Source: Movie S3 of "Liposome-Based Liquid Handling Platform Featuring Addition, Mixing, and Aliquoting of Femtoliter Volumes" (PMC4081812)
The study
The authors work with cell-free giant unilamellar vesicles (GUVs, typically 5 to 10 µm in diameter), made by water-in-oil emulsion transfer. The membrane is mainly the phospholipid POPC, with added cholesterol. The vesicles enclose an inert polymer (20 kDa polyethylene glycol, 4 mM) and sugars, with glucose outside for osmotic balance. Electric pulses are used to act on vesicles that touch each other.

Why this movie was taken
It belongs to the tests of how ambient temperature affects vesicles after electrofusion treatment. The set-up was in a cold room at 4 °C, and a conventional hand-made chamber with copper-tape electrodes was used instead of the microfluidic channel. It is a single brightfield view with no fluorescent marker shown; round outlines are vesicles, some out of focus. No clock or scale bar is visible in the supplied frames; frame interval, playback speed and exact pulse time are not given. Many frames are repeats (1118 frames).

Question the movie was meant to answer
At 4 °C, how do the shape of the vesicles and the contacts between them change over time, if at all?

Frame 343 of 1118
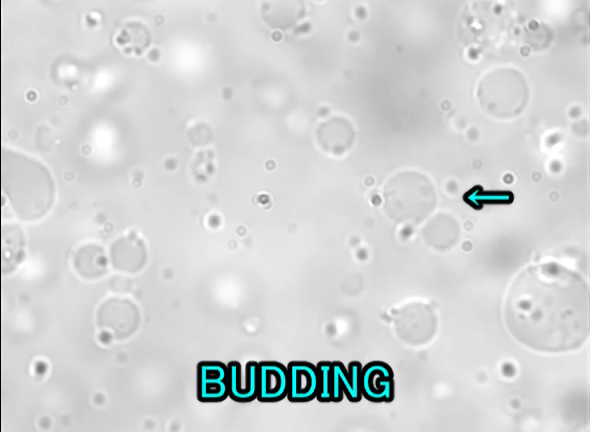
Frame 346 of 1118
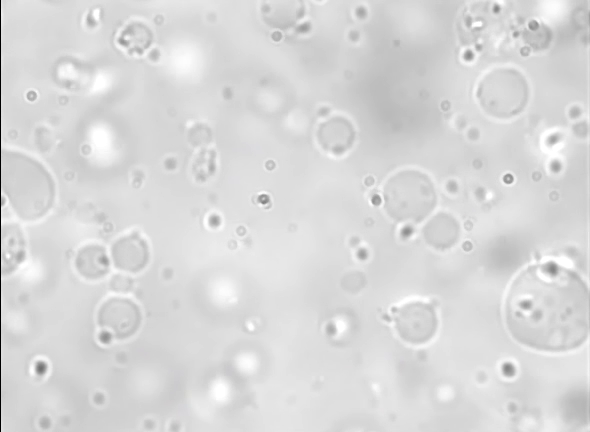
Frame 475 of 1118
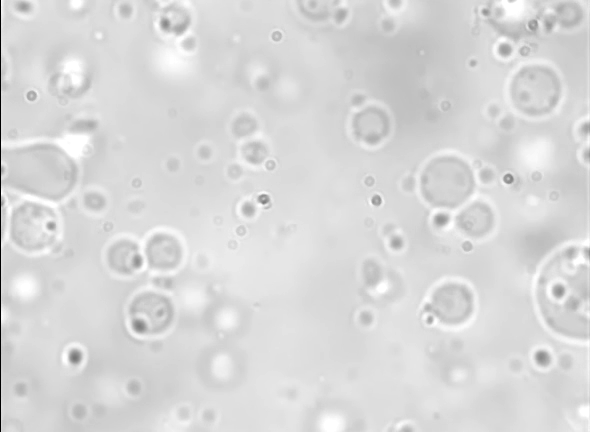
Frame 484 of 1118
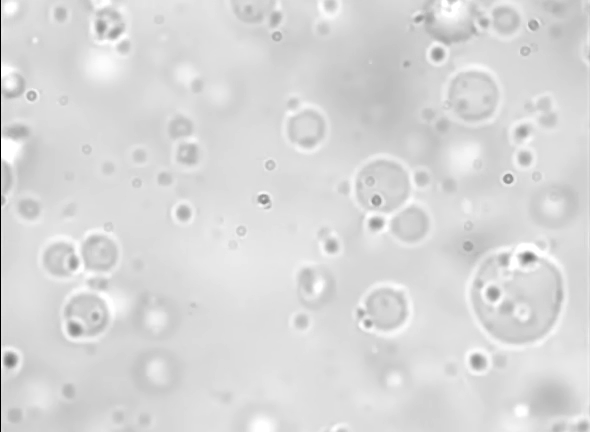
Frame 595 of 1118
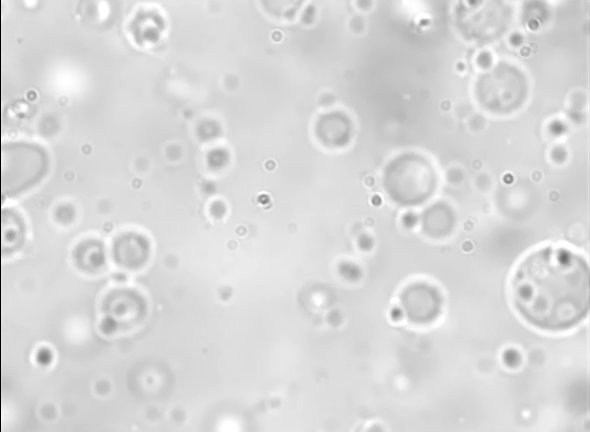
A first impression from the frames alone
Budded products separate into closed round vesicles at 4 °C with no fission protein and no visible second trigger. Frames show touching near-spheres persist from about 343, then gaps open (central about 650–707, trio lower vesicle about 725–741, right-hand pair about 750–780, trio upper pair after about 1105). Daughters stay round and do not visibly re-merge. POPC–cholesterol should be one fluid phase here, so domain line tension is not an obvious cutter. Theory says a closed neck stores curvature energy, but severing it must cross a barrier, so a delayed loss of contact without machinery is notable. Inference: cold may make thin necks or tubes more likely to break, but the movie has no warm control.

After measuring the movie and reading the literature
Budded vesicles drift apart in the cold
After fused lipid vesicles bud into touching spheres, three of the four budded groups in this cold-room movie lose at least one contact, which the paper's own authors already reported, counted and drew, although brightfield cannot show that the last lipid thread is cut.

Severing of the necks and a role for cold, the two claims that would make this notable, cannot be tested from these files: there is no membrane dye and no warm control. What can be tested, the parting of budded vesicles, is real, and it is the paper's own headline.

What the vesicles do. Fused bodies neck and round up into touching spheres. Three of four products then lose at least one contact; the left-edge product does not. In tracks from frame 605 the right-hand pair touches (gap 0.0 ± 0.6 px), opens from about 765 and stops near 12 px, about 2 µm. The central pair, touching at about 605-645, is clearly apart from about 741 and reaches about 47 px, 8.5 µm. The trio's upper pair opens only in about the last ten frames, with one member defocusing. Its lower vesicle was misread: a small vesicle sits between it and its neighbour from about frame 165, so a 9-11 px gap was already there. This small vesicle fades at about 637-797 and the gap widens from about 765; where it goes is not resolved. The stage shift and main refocus precede the openings, though lesser focus changes continue through them.

What it means. Partings are no larger than the wandering of unrelated vesicles, so drift suffices once daughters are free or loosely held. In the central gap no line appears in 25 sampled frames (peak at most 1.6 grey levels), whereas a filament on the same product at frame 221 gives 4.9. This favours severing there, but the control is one frame in another focus state, and in Movie S2 a tube tens of micrometres long often fades from view. The right pair's plateau leaves a tether possible. The same strip test failed for the right pair and trio.

What the paper says. The abstract, the section 'Complete fission' and Fig. 3, which uses this right-hand pair, report the separation by thermal fluctuations, with 8 of 15 detached, so 7 were not. Cooling towards a cholesterol-broadened transition is offered as speculation. Fig. 3 labels fusion and budding 30 °C and fission 4 °C, so cooling is the claimed trigger; the text instead describes observation after fusion in the cold room. That ambiguity leaves the temperature history unclear.

Elsewhere, thermal fission by tether rupture (PMC6906453) and curvature-driven neck fission (PMC7021675) are published.

Verdict: a real, already reported event, with one mistaken contact and an unproven cut. The only unreported detail, one small vesicle in one product, is minor.

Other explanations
1. Thin tether still present and lengthening. For: S2 tubes are long and often barely visible; the right gap stops at about 2 µm. Against: no line in the central gap. About 35% for at least one pair counted as fission.
2. Already severed at budding; time, not cold, let them drift. For: contacts last hundreds of frames and open at scattered times; drift-sized motion. Against: the one S2 pair was joined. About 20%.
3. Flow, stage motion or shear broke the necks. For: stage shift at 477-485. Against: contacts survive it and open about 260 or more frames later. About 10%; slow convection is not excluded.
4. Focus or projection: one daughter rises out of plane. For: repeated focus changes, the right lower daughter blurs, the left trio member defocuses at the end. Against: gaps persist with both outlines visible. About 5% for the right and central pairs; about 30% for the upper-trio gap. Rising out of plane would itself still be a separation, but in-plane gaps would then be wrong.
5. Separate vesicles that merely touched. Against: for the trio, budding from one fused body is seen directly at 121-165; for the right and central products the peanut stage is visible. Under 5%.

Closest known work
Nearest: PMC4081812 (source, opened): same movie, same finding. Left as new: only the small vesicle between two trio daughters and the staggered dates, neither of them mentioned in the text.
PMC6906453 (opened, passages): DPPC vesicles cycled through the gel-fluid transition in flow split by tether rupture. Same: protein-free thermal fission. Differs: crosses the transition and applies shear.
PMC7021675 (opened, passages): closed-neck dumbbells divide when membrane-bound GFP raises spontaneous curvature; fission is exergonic with a barrier, confirmed by no lipid diffusion. Same: neck fission without dedicated machinery. Differs: trigger, and proof of severing.
PMC9224789 (review, opened, passages): DPPC/DLPE vesicles bud and divide on heating cycles. Differs: heating, mixed lipids.

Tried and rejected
First central-pair tracks collapsed onto one vesicle; re-tracked with hand-placed keyframes. First tether-visibility controls were placed at wrong coordinates, so their filament numbers are void; repeated correctly in a check, where only frame 221 shows a clear line and peaks in other frames come from nearby debris and outlines. Gap strips for the right pair and trio are uninformative. Stage shift and splice as the cause were rejected. No tracking before 605 because of focus reversal. Elapsed time cannot be measured because the frame interval is unknown.

